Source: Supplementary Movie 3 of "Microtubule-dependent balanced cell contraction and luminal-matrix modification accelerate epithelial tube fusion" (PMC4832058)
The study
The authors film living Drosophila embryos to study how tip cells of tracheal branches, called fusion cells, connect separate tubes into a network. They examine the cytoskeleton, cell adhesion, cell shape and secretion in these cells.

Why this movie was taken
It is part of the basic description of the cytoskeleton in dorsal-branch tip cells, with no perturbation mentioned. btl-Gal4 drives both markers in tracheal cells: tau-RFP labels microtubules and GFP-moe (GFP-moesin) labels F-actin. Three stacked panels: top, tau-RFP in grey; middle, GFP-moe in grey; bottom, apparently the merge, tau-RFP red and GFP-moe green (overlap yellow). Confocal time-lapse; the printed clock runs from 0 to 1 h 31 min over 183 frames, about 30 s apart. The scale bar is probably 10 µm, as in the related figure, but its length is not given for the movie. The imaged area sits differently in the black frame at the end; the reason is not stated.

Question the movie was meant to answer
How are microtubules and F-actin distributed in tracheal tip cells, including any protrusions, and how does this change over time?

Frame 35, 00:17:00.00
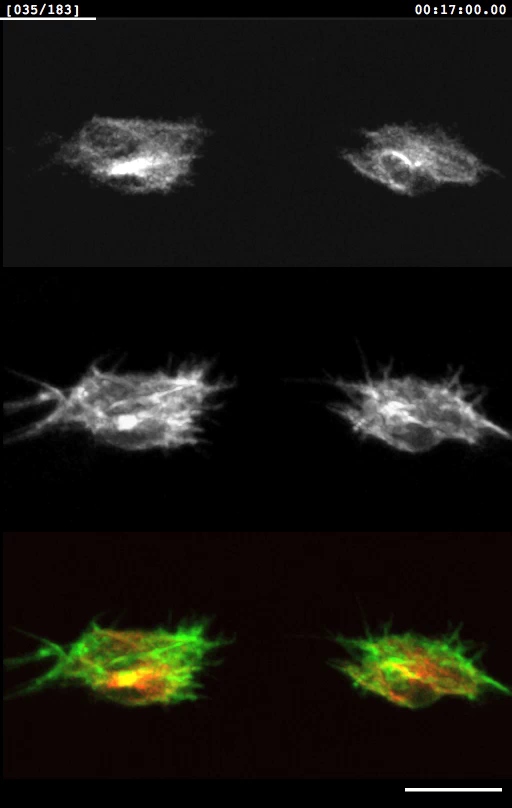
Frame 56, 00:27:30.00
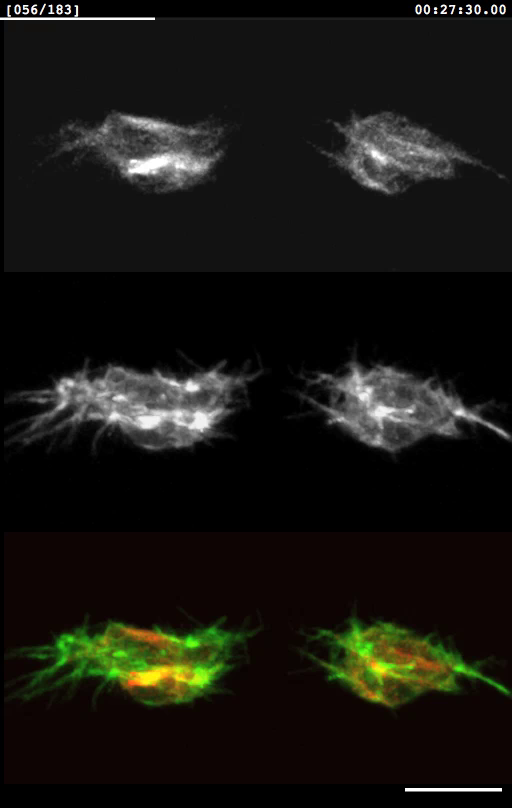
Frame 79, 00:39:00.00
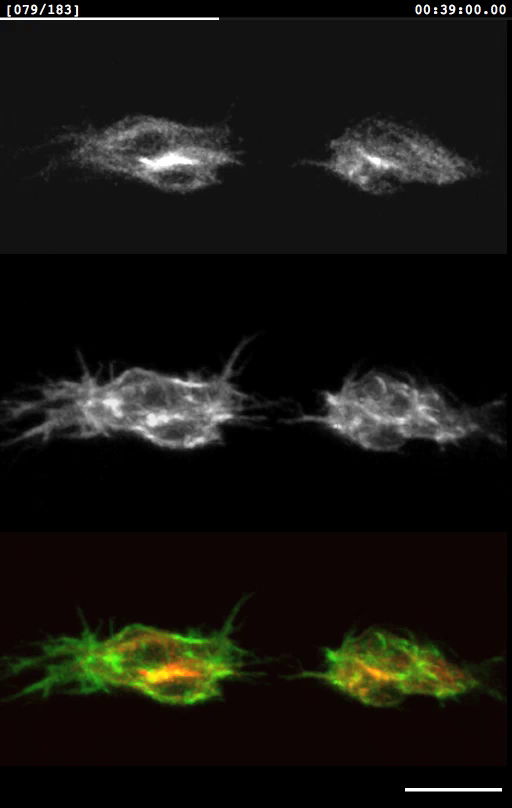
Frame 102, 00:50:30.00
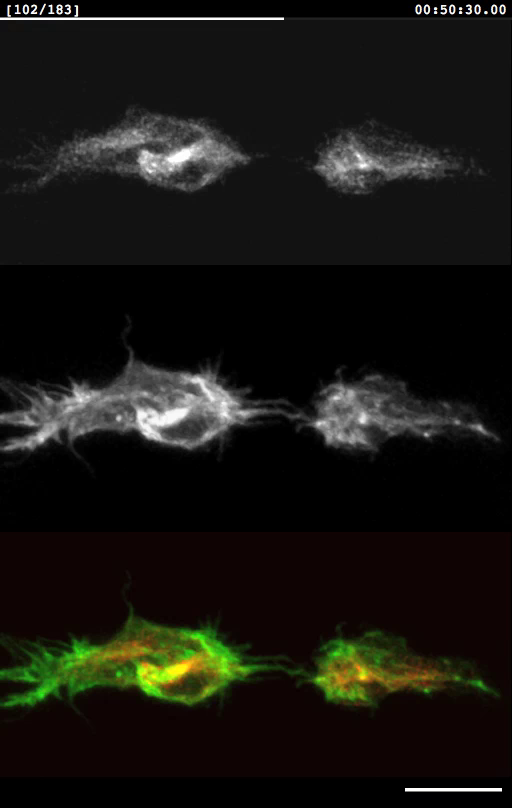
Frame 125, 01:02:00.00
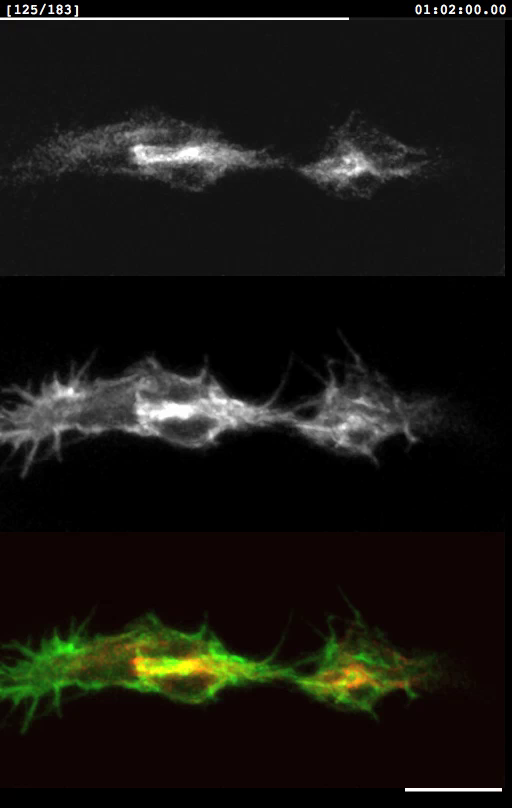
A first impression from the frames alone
Bridging filopodia change from slack and curved to straight, as if tension appears only after about 15 minutes of contact. Seen: the first apparent links are bent. Curved filopodia from both sides converge at 31:00, and an S-shaped actin filament spans the gap at 33:30, still loose at 36:00. By 49–50:30 the bridging filopodia run nearly straight and parallel, and at 54:30–57 a single straight actin strand joins them. Inference: the first touch probably carries no pull, and load-bearing adhesion forms later. That would separate recognition from traction and could explain why convergence is slow just after first contact. The alternative is that short filopodia over a smaller gap simply look straighter. Adhesion and tension are not labelled.

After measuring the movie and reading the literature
First thin cell bridge sags; later bundle straighter
In the one pair of fly airway tip cells filmed here, the first thin actin-filled link between the cells stays bent for about five minutes, is lost among new links, and gives way to a brighter and on average straighter bundle; whether tension causes this was not tested.

What is missing comes first. Nothing here measures force, adhesion on the bridge or depth, and only one cell pair in one movie could be examined; none of five other movies opened could test the finding. The tension claim is therefore untested.

In that one pair, two tip cells face each other across a gap of about 10 um, taking the bar as 10 um. At 31:00 filopodia from both sides meet. The first link is bent in all 12 frames traced to 36:30, with a sag of 13-24% of its span and a bend point that hardly moves (images). This part is solid as a two-dimensional observation.

The link was not seen to tighten. By about 37-38 min it is lost among loops, crossed strands and one straighter strand, and curved strands remain to about 49 min. The dominant path becomes straighter on average, from 0.12-0.13 to 0.075-0.08 and then 0.06. The trend remains in a narrowed gap range, but gap still falls within it. Several results go against a clean change: three late hand traces give 0.10-0.16 and overlap early values; a short-window curvature test is null and higher in the latest period, though unsuited to gentle bends; and the straight-line test wrongly passes some bent early frames.

Closing speed does not follow straightness simply. The gap closes at 0.57 um/min before contact and 0.60 with the bent link, reopens at 0.42, then closes at only 0.18 while straighter strands are present. Fast closing, 0.78, starts near 49 min. Only this last step agrees with delayed tension. The later bridge is brighter in actin and shows tau signal from about 43 min, so bundling may straighten it, although nearby cell-body blur adds signal. Free filopodia are often just as straight without a partner, in the few shorter examples measured. Pinning by neighbours or a bend in depth remains possible, and curved filopodia in other cells can pull while coiling (PMC8960877).

The source paper does not mention bridge shape in the passages and Figs 1, 2 and 4 that I viewed, but already reports E-cadherin build-up over about 20 min followed by contraction. In Fig 2h one control series has a straight bundle at 15 min and one E-cadherin RNAi series has looped strands at 30 and 60 min; this is suggestive only.

Verdict: a bent first link is confirmed in one pair; later straightening is gradual, mixed and by replacement; its cause cannot be told. New relative to the source is the shape and replacement of this first link, nothing broader.

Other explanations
A. Delayed tension after adhesion (first reader), about 20%, may coexist with the above. For: fast closing -0.78+-0.08 um/min in f98-108 follows the lower-sag phase (stable at 3 of 3 thresholds); Fig 2h stills, 1 control vs 1 RNAi series. Against: before contact -0.57, with the bent link -0.60 (f63-72), then reopening +0.42 (f72-80), then only -0.18 (f80-98) while straighter strands were present; centroids in f80-98 drift apart slightly, +0.064. 
B. Geometry only, a narrower gap looks straighter, about 15%. Gap correlates with sag; restricting gap reduces but does not remove the confound. 
C. Bend pinned to neighbouring tissue, or lying in z, about 10%. The bend point is nearly fixed for 5.5 min, which fits a pinned V under tension as well as slack. Untestable without z. 
D. Twisting and buckling while pulling (PMC8960877): means curvature does not prove absence of force; not tested here. 
E. Noise, duplicate frames or compression: rejected for the early bend.

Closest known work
Nearest opened: PMC4832058 (source, passages). Same cells, adhesion build-up then contraction; what is left as new is only the bent shape and replacement of the first link, in 1 pair. 
PMC8960877 (opened, passages): filopodia and pulled tethers twist, buckle and coil while generating traction; no two-cell bridge time course. 
PMC13260368 (opened, passages): tracheal trunk protrusions and terminal cells recoil after laser cuts; contacts to matrix, not tip-to-tip bridges. 
PMC6557217 (abstract only): endothelial filopodia from approaching capillaries interlace before anastomosis; Golgi and electron microscopy, not live. 
PMC3788765 (abstract only): transient contacts between dendritic filopodia, ZO-1. 
8 searches of open-access titles and abstracts found no measurement of bridge straightening in fusion cells; that is a limited search.

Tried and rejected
2 um curvature windows: null, and opposite in the latest period; insensitive and edge-contaminated, so neither support nor refutation. Straight-line test: false positives at f63, 69, 71. Automated paths switch strands; hand-anchored traces had ends chosen by eye, without blinding, and were few late. Centroid distance is affected by the right cell leaving the frame. A length-matched comparison with free filopodia was not achieved: only 7 shorter hand-picked examples. Slow convergence immediately after contact: rejected, since closing continues at the pre-contact rate for about 4.5 min before reversing. Fifteen minutes as a sharp onset: rejected; the change is gradual and mixed.

